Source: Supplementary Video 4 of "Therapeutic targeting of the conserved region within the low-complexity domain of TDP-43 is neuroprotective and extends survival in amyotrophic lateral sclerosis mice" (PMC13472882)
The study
The authors examine a conserved stretch (residues 320–340) in the low-complexity domain of TDP-43, a protein linked to amyotrophic lateral sclerosis, by deleting it or applying a small molecule designed to bind it, in cells, neurons and mice. Part of the work looks at TDP-43 condensates in the cytoplasm and at organelles in living cells.

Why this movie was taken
It is one of a set pairing TDP-43 with different organelle markers. Cells (HEK293 according to the text) express EGFP–TDP-43ΔNLS, human TDP-43 with its nuclear localization signal inactivated so that it accumulates in the cytoplasm (green; the caption calls the green bodies condensates), and DsRed-ER, marking the endoplasmic reticulum (purple/magenta). No drug or stress is mentioned. Single panel, live confocal imaging with a 63x objective at 37 °C. Scale bar 2.5 µm. Playback is six frames per second; no clock is printed. The methods give 1.76 s between frames for related mitochondria movies; whether this applies here is unsure.

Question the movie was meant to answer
How do the TDP-43 condensates and the endoplasmic reticulum behave relative to each other over time?

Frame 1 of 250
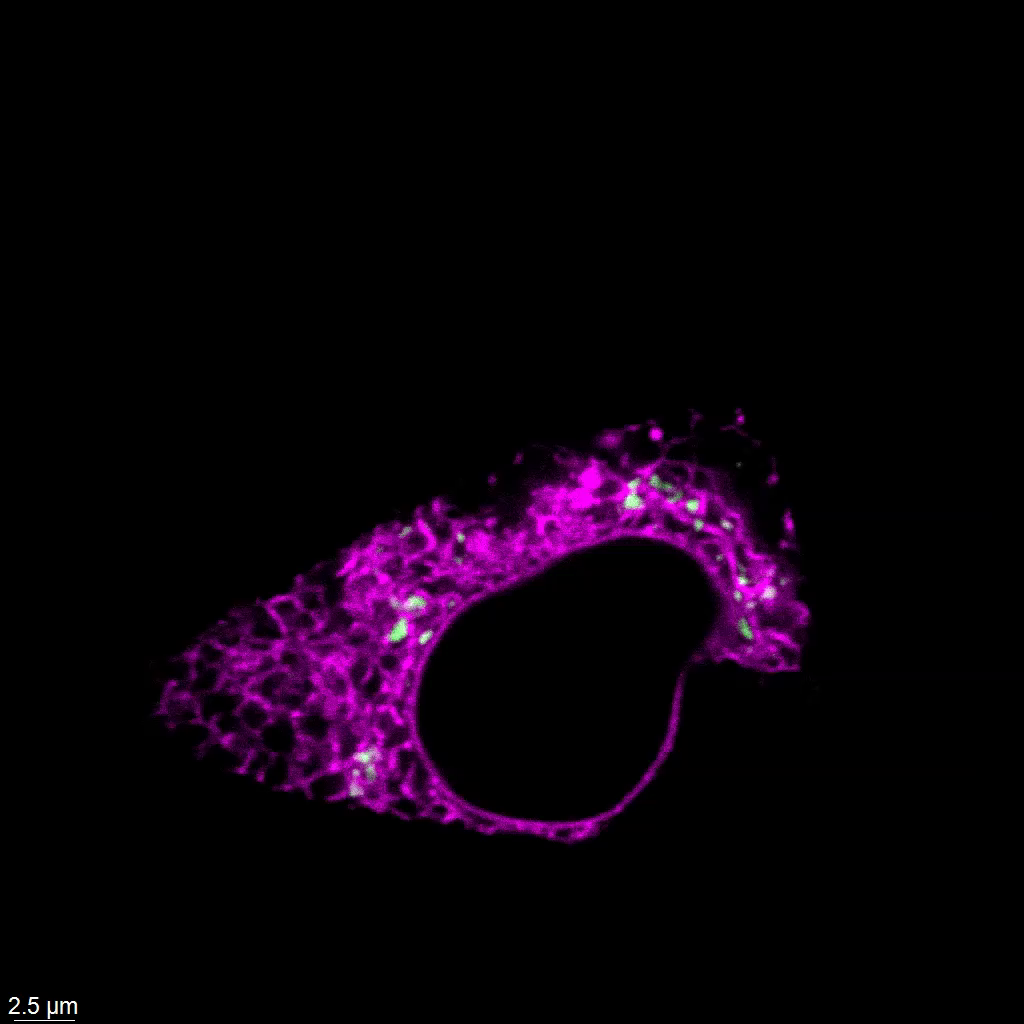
This cell brings together two systems: TDP-43, an RNA-binding protein that normally resides mostly in the nucleus, and the endoplasmic reticulum (ER), a continuous membrane network that includes the nuclear envelope. With its nuclear localization signal inactivated, EGFP–TDP-43 stays in the cytoplasm; the nucleus, outlined by its DsRed-ER-labelled envelope, shows no detectable EGFP. In other work, TDP-43 self-associates through its low-complexity domain, including the conserved segment studied here, and can form either fluid or more solid condensates. The movie asks whether these bodies drift freely, are confined by ER, or travel with it.

The ER looks intact, forming an open polygonal mesh of tubules in the tapered end of the cell and a denser weave around much of the nucleus. TDP-43 has already condensed into many bodies, roughly a micrometre across or smaller, grouped in the denser ER regions and largely missing from the tapered end. Many are elongated or angular rather than round, perhaps because membranes squeeze them, because several small bodies adjoin, or because they relax slowly. Most touch ER. Overlap inside the bodies is weak evidence, because they look brighter in the DsRed-ER channel than the ER beside them, as EGFP bleed-through or display blending would produce. At this resolution, proximity cannot establish attachment either; shared movement would be stronger evidence.

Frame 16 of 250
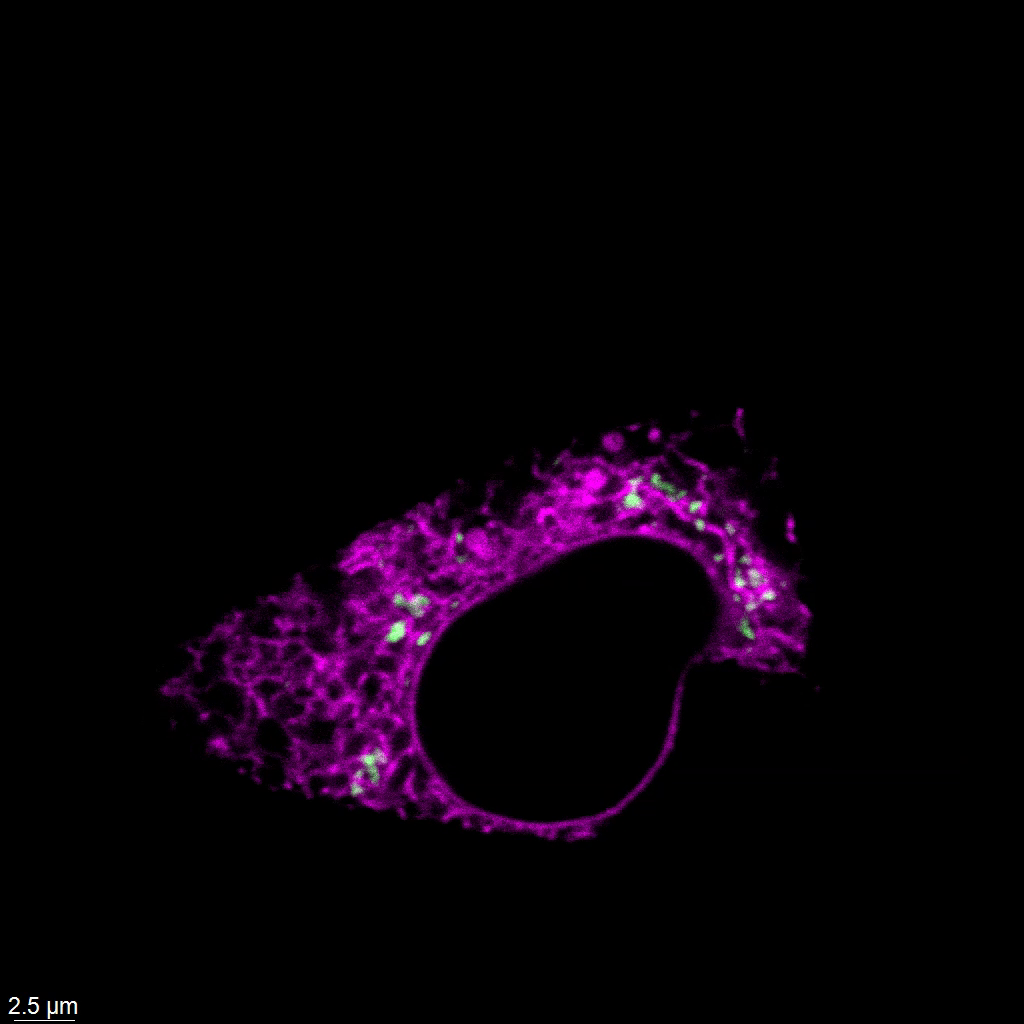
The ER remodels while the TDP-43 condensates largely hold their places. In the tapered end, tubules shift and junctions rearrange, so many of the first frame's polygons can no longer be matched, whereas the nuclear envelope barely moves, ruling out whole-cell drift. In other cells, motors and growing microtubules pull ER tubules [PMC7090928]; that probably drives this too. The ER signal is also about 16% weaker, more likely from bleaching or a slight focus change than from membrane loss.

The large angular condensate and its small oval neighbour beside the nucleus keep their shapes and spacing. The group just above them changes from one dominant body with a faint flank to several lobes, through either rearrangement or tilting through the focal plane. At the cell's end opposite the taper, additional bodies light up among those already there and the local EGFP signal rises by nearly half, mostly within the first new image. That is too abrupt for growth by slow accumulation and probably means bodies entering the focal plane. No clear fusion or rounding occurs, which fits viscous or confined material, although so short an interval is a weak test. The condensates' limited movement fits caging by dense ER or tethering, without separating the two.

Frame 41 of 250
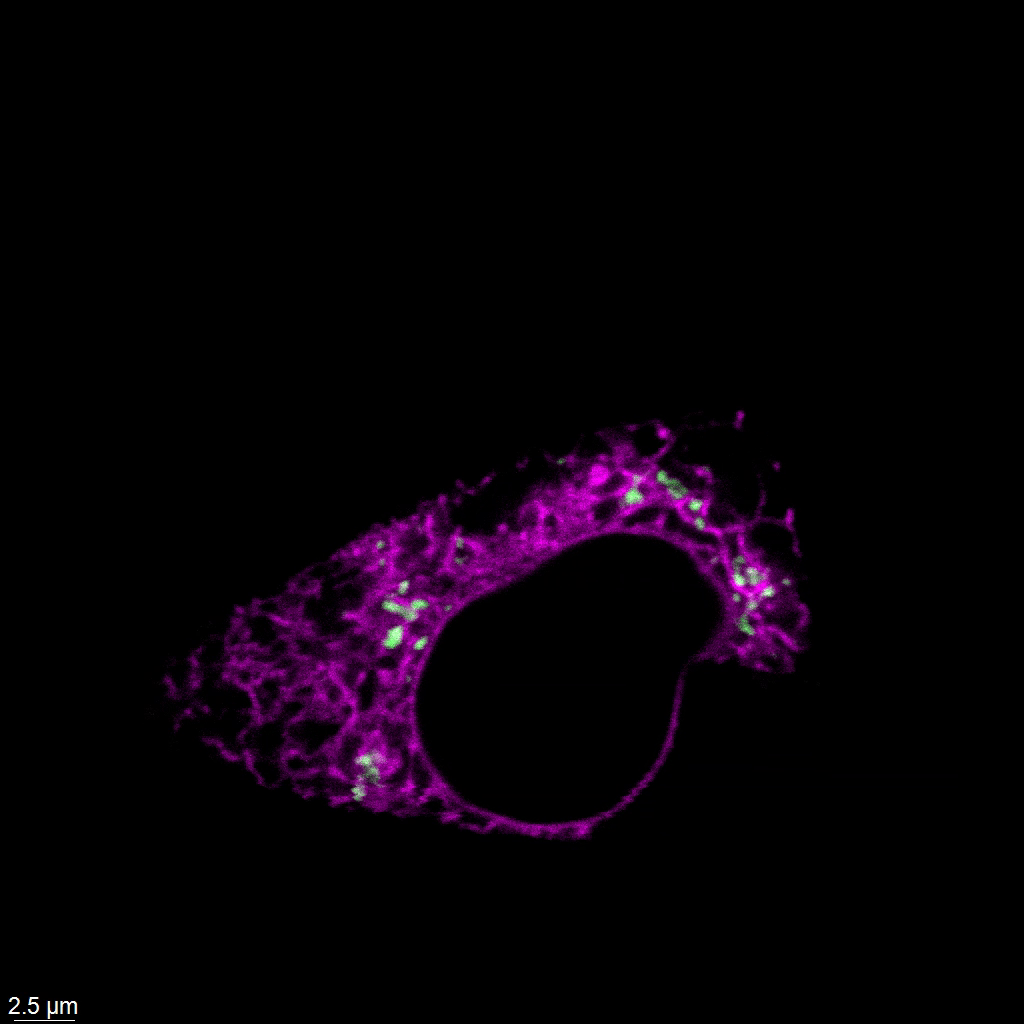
The ER network keeps remodelling while the TDP-43 condensates make only small, local moves, some of them together. Tubules rearrange in the tapered end, the sheet-like ER along the upper margin thins and opens gaps, and a rounded ER profile there is lost from view. Beside the nucleus, the large angular condensate, its oval neighbour and the lobed group shift gradually by about 0.2 µm in the same direction, while the nearby envelope stays almost fixed. This suggests that they share a moving local surrounding, ER or cytoskeleton, though it does not prove attachment to ER.

The lobed group spreads into a branched shape instead of rounding up, so its lobes are probably distinct bodies in contact or one poorly relaxing material. A small condensate becomes visible above it late in the interval, more likely entering the focal plane than newly condensing. Near the cell's right end, the chain and cluster stay put as ER gaps open around them, favouring local confinement or anchoring over free drift.

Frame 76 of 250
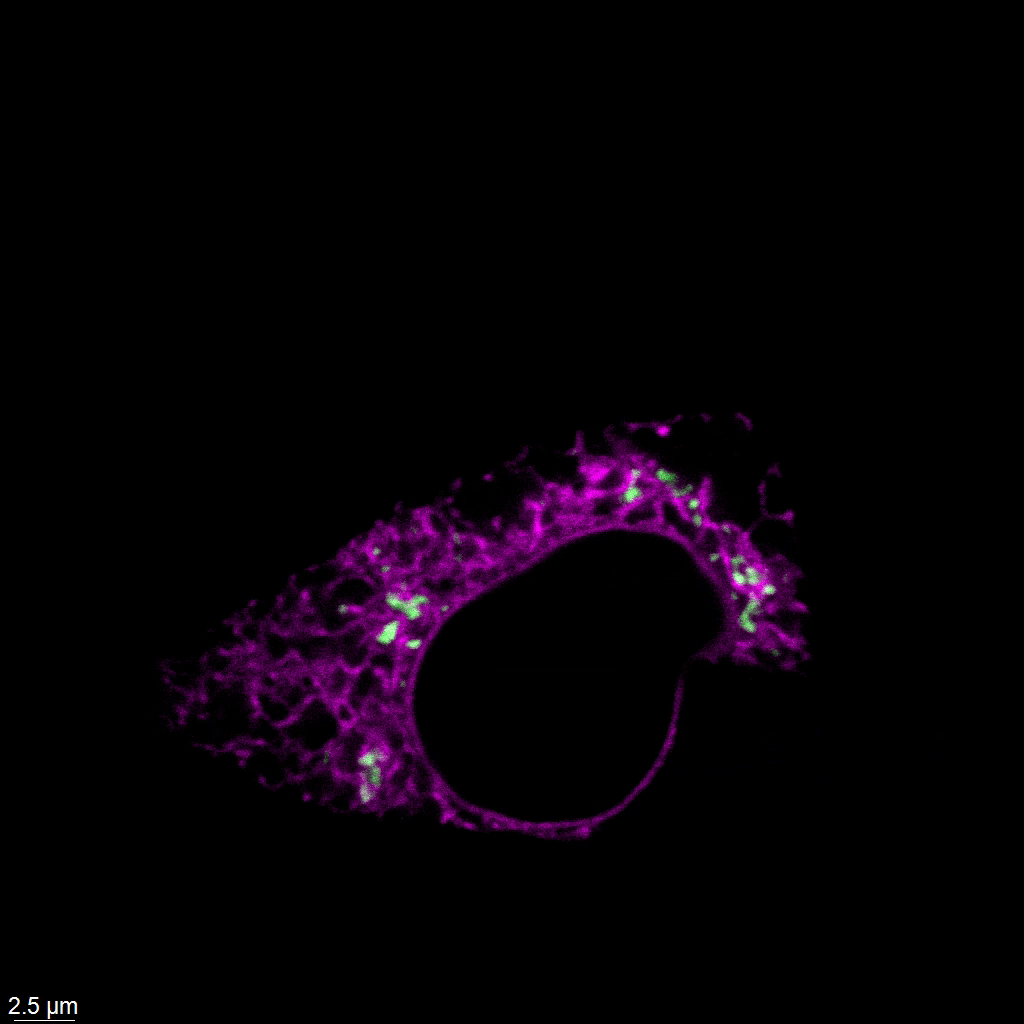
The ER keeps remodelling around TDP-43 condensates that stay within their neighbourhoods, but nearby condensates no longer all move together. Beside the nucleus, the large angular condensate and its oval neighbour shift together by roughly 0.3 µm, mostly late in the interval and away from the nucleus. The adjacent stretch of nuclear envelope shifts the same way at the same time, by about 0.2 µm, so the gap between it and the oval condensate hardly changes. The pair and the local envelope, itself part of the ER, therefore seem to be displaced as one patch, perhaps pushed or pulled through the cytoskeleton. The lobed group does not follow and its arms draw slightly inward, so it is at least partly uncoupled from that patch.

In the group nearer the tapered end, the separated lobes close into a column that keeps an irregular outline, so contact or overlap is likelier than liquid fusion. The chain above the nucleus loses continuity late on, as the dense ER there opens into a mesh; tilting or a focus change could explain part of both changes. A small condensate appears beside an ER gap and stays near it, fitting confinement, though it probably entered the focal plane.

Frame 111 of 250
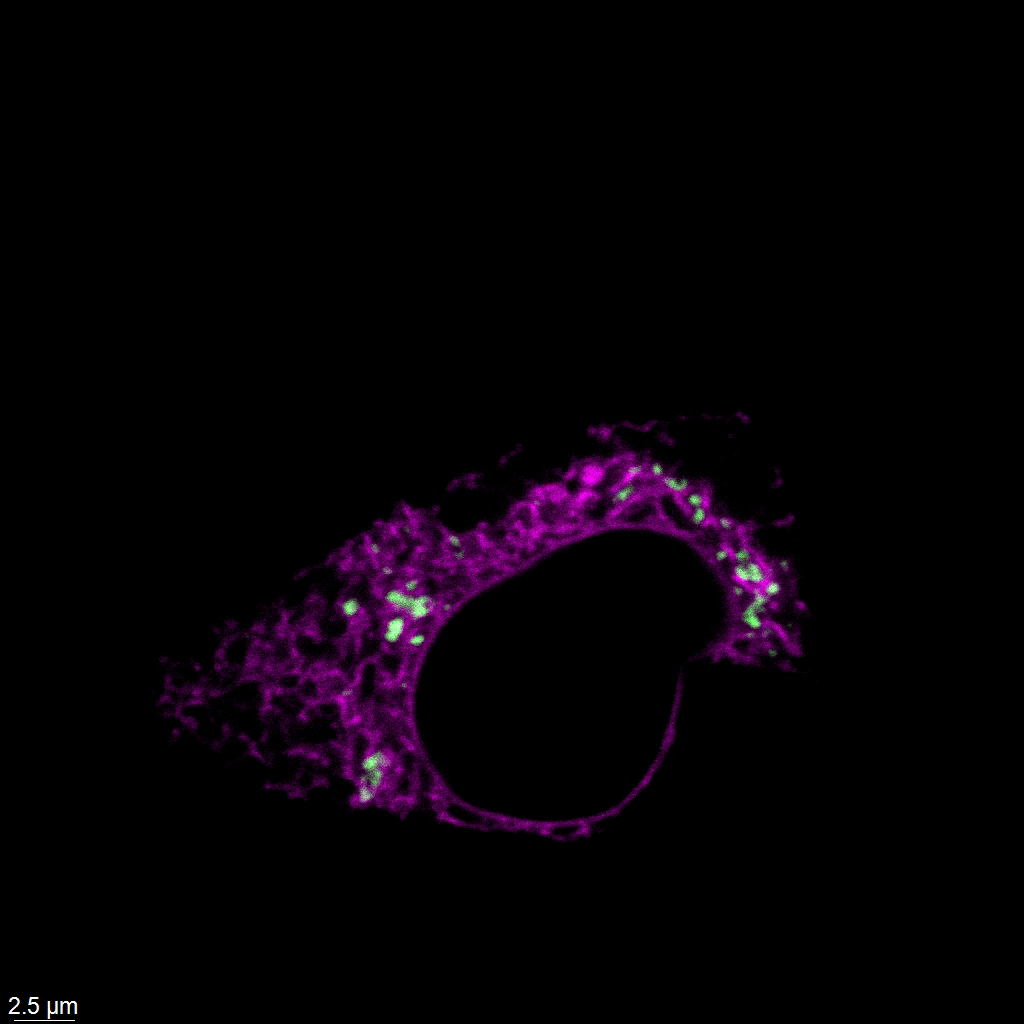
The TDP-43 condensates remain local while the ER around them keeps reorganizing, and the shift seen earlier partly reverses. Beside the nucleus, the large angular condensate moves back toward the envelope by about 0.3 µm and turns more upright, and its oval neighbour moves about 0.2 µm the same way. The envelope beside them also returns, but by only about 0.1 µm, so this looks like back-and-forth motion of a loosely linked, confined patch rather than directed transport.

The small condensate near the ER gap also edges about 0.3 µm toward the nucleus, remaining visible as the gap loses its clear outline. It becomes larger and roughly twice as bright, and a small body above the lobed group brightens too. TDP-43 could be accumulating there, but movement into focus is at least as likely, since the chain above the nucleus dims over the same interval while the column near the tapered end keeps its brightness. The lobed group thickens without becoming round, and the chain resolves into separate bodies. Neither shows clear fusion, while stable ER attachment remains unproven.

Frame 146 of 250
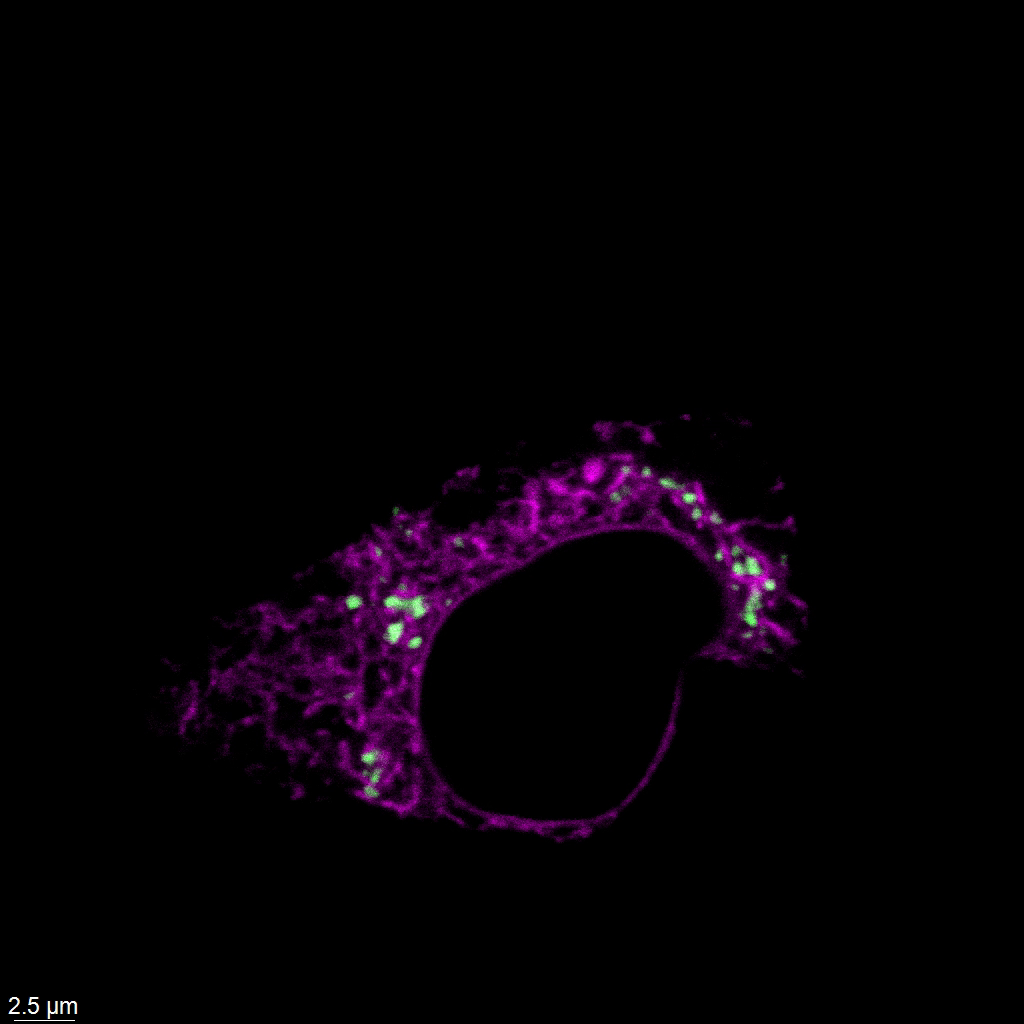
The TDP-43 condensates stay within their neighbourhoods, yet bodies that touch come apart again. In the group nearer the tapered end, the irregular column gradually resolves into three bodies with dim gaps between them. This strengthens the earlier reading that they were in contact or overlapping rather than fused, although the column also loses about a quarter of its EGFP signal, so a change in focal plane could contribute. The lobed group's slanting arm swings level without rounding up, so it rearranges as joined pieces or a slowly relaxing material.

The ER remodels more extensively. Openings beside the nucleus lengthen between ER strands, and the tapered-end mesh loses its earlier polygons. The envelope beside the pair retreats by about 0.1 µm, and by about 0.2 µm a little farther along, while the large angular condensate hardly follows, so that condensate is not rigidly coupled to it. The small condensate by the former ER gap wanders about 0.3 µm around the large one without changing their separation, and keeps its size and brightness. The body above the lobed group fades, favouring focus over TDP-43 accumulation as the cause of its earlier brightening.

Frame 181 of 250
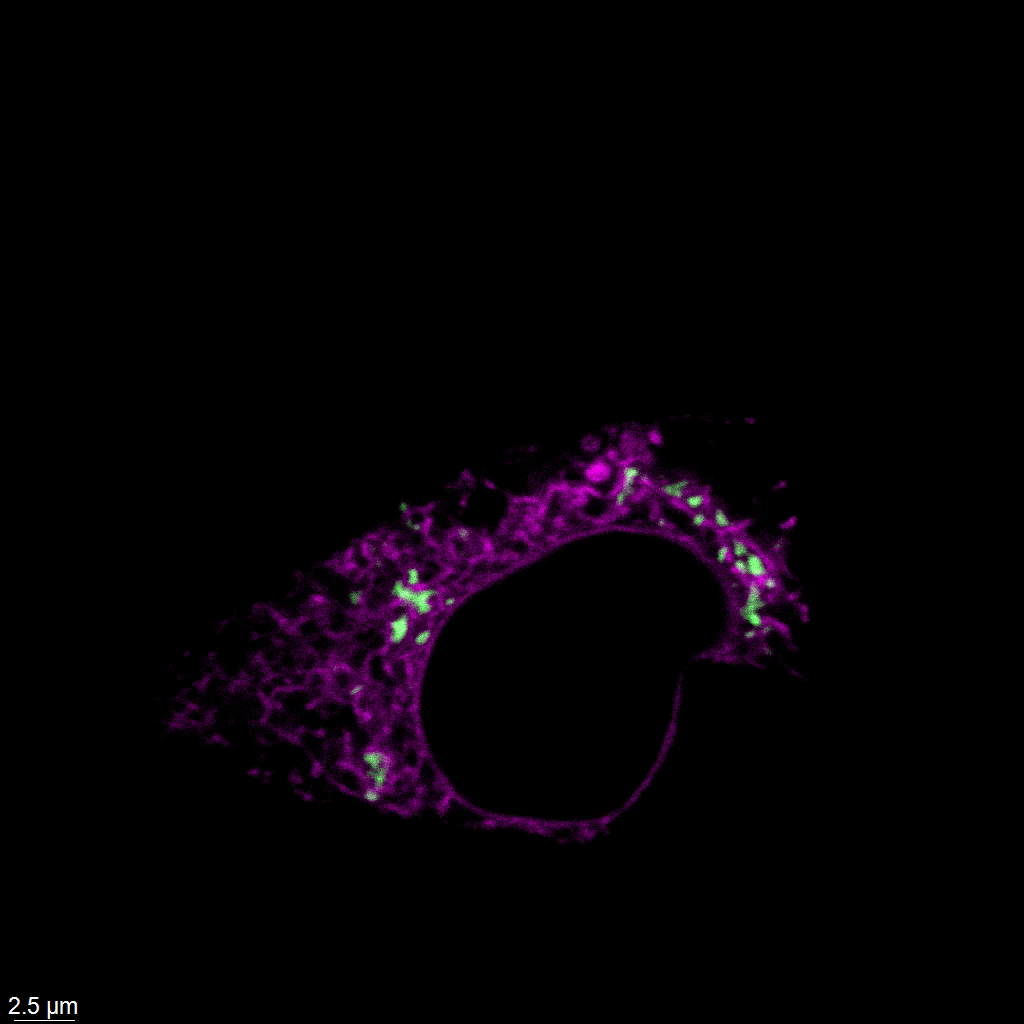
The TDP-43 condensates beside the nucleus again shift together over a short distance, suggesting that the cytoplasm around them moves as a loosely linked whole. Mostly early in the interval, the large angular condensate, its oval neighbour, the lobed group and the upper body of the column near the tapered end edge roughly 0.2–0.4 µm toward the nucleus, while the envelope hardly moves. The small condensate by the former ER gap joins in at first but then slips back, so the linkage is uneven.

The lobed group becomes a branched, cross-like shape as the body above it reappears and comes into contact, without rounding up. The separated column bodies partly reconnect; such reversible contact fits clustering or overlap better than liquid fusion. The small condensate fades late, probably leaving focus rather than dissolving. Meanwhile, the elongated ER openings beside the nucleus round up and then shrink, and the tapered-end mesh rearranges, so the condensates outlast the particular ER meshes around them.

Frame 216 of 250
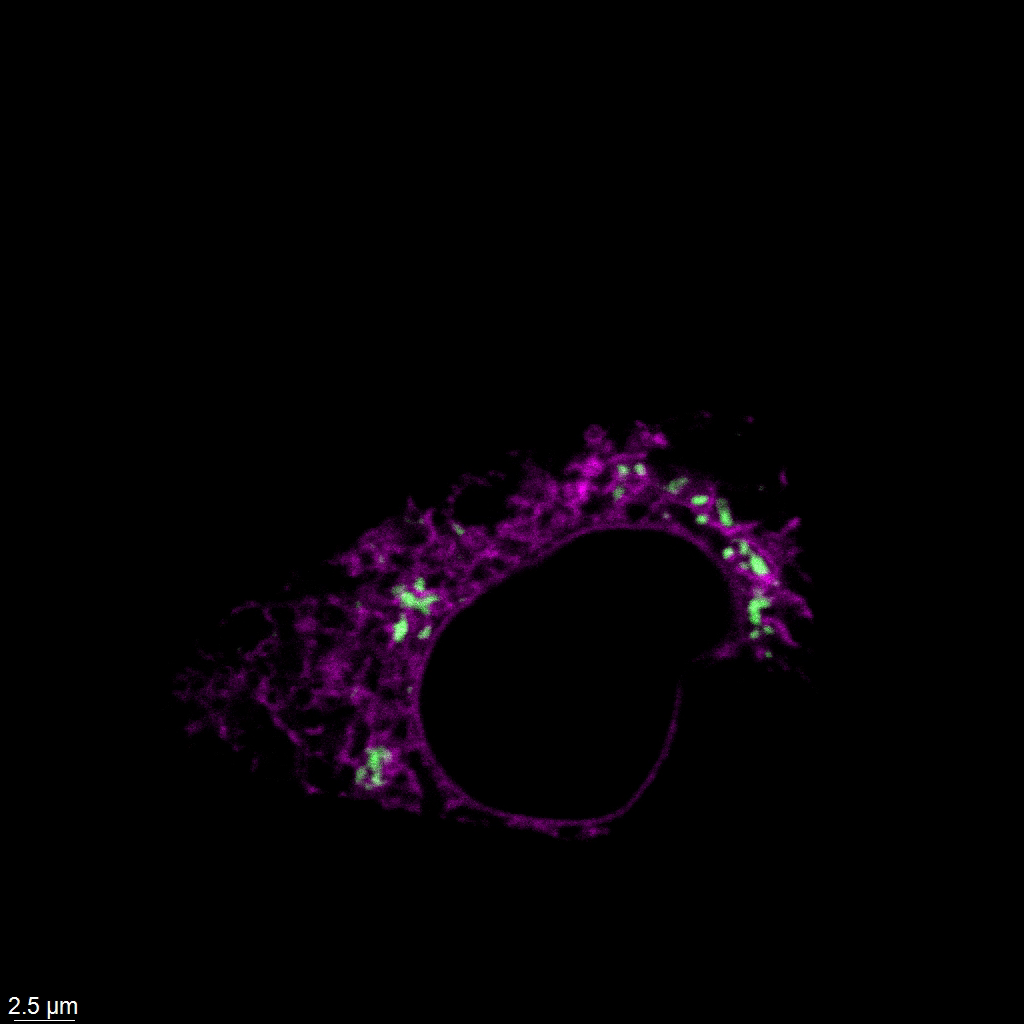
The TDP-43 condensates keep their neighbourhoods while clusters within them rearrange and partly come apart. Above the nucleus, one elongated condensate gives way around mid-interval to two small bodies side by side and a fainter third below. This looks more like touching bodies separating, or tilting through focus, than division of a droplet. In the same chain, farther from the taper, a compact condensate gains a dim extension, lengthening from about 0.8 to 1.4 µm by mid-interval, and then keeps that rod shape. It may be a second body coming into view, and it does not round up. The column near the tapered end grows a side arm over the same period and becomes branched. The large angular condensate stays put while its oval neighbour slides about 0.2 µm along the envelope, so even this pair can move independently.

The ER changes more. A long, slanting strand becomes prominent along the tapered end and a narrow cleft opens between the ER and the lower envelope, probably through tubule pulling and sliding. A small body on the tapered-end side of the lobed group brightens and then fades in place, which fits passage through focus. Condensate position therefore does not depend on a fixed ER mesh, though transient contacts or cytoskeletal confinement remain possible.

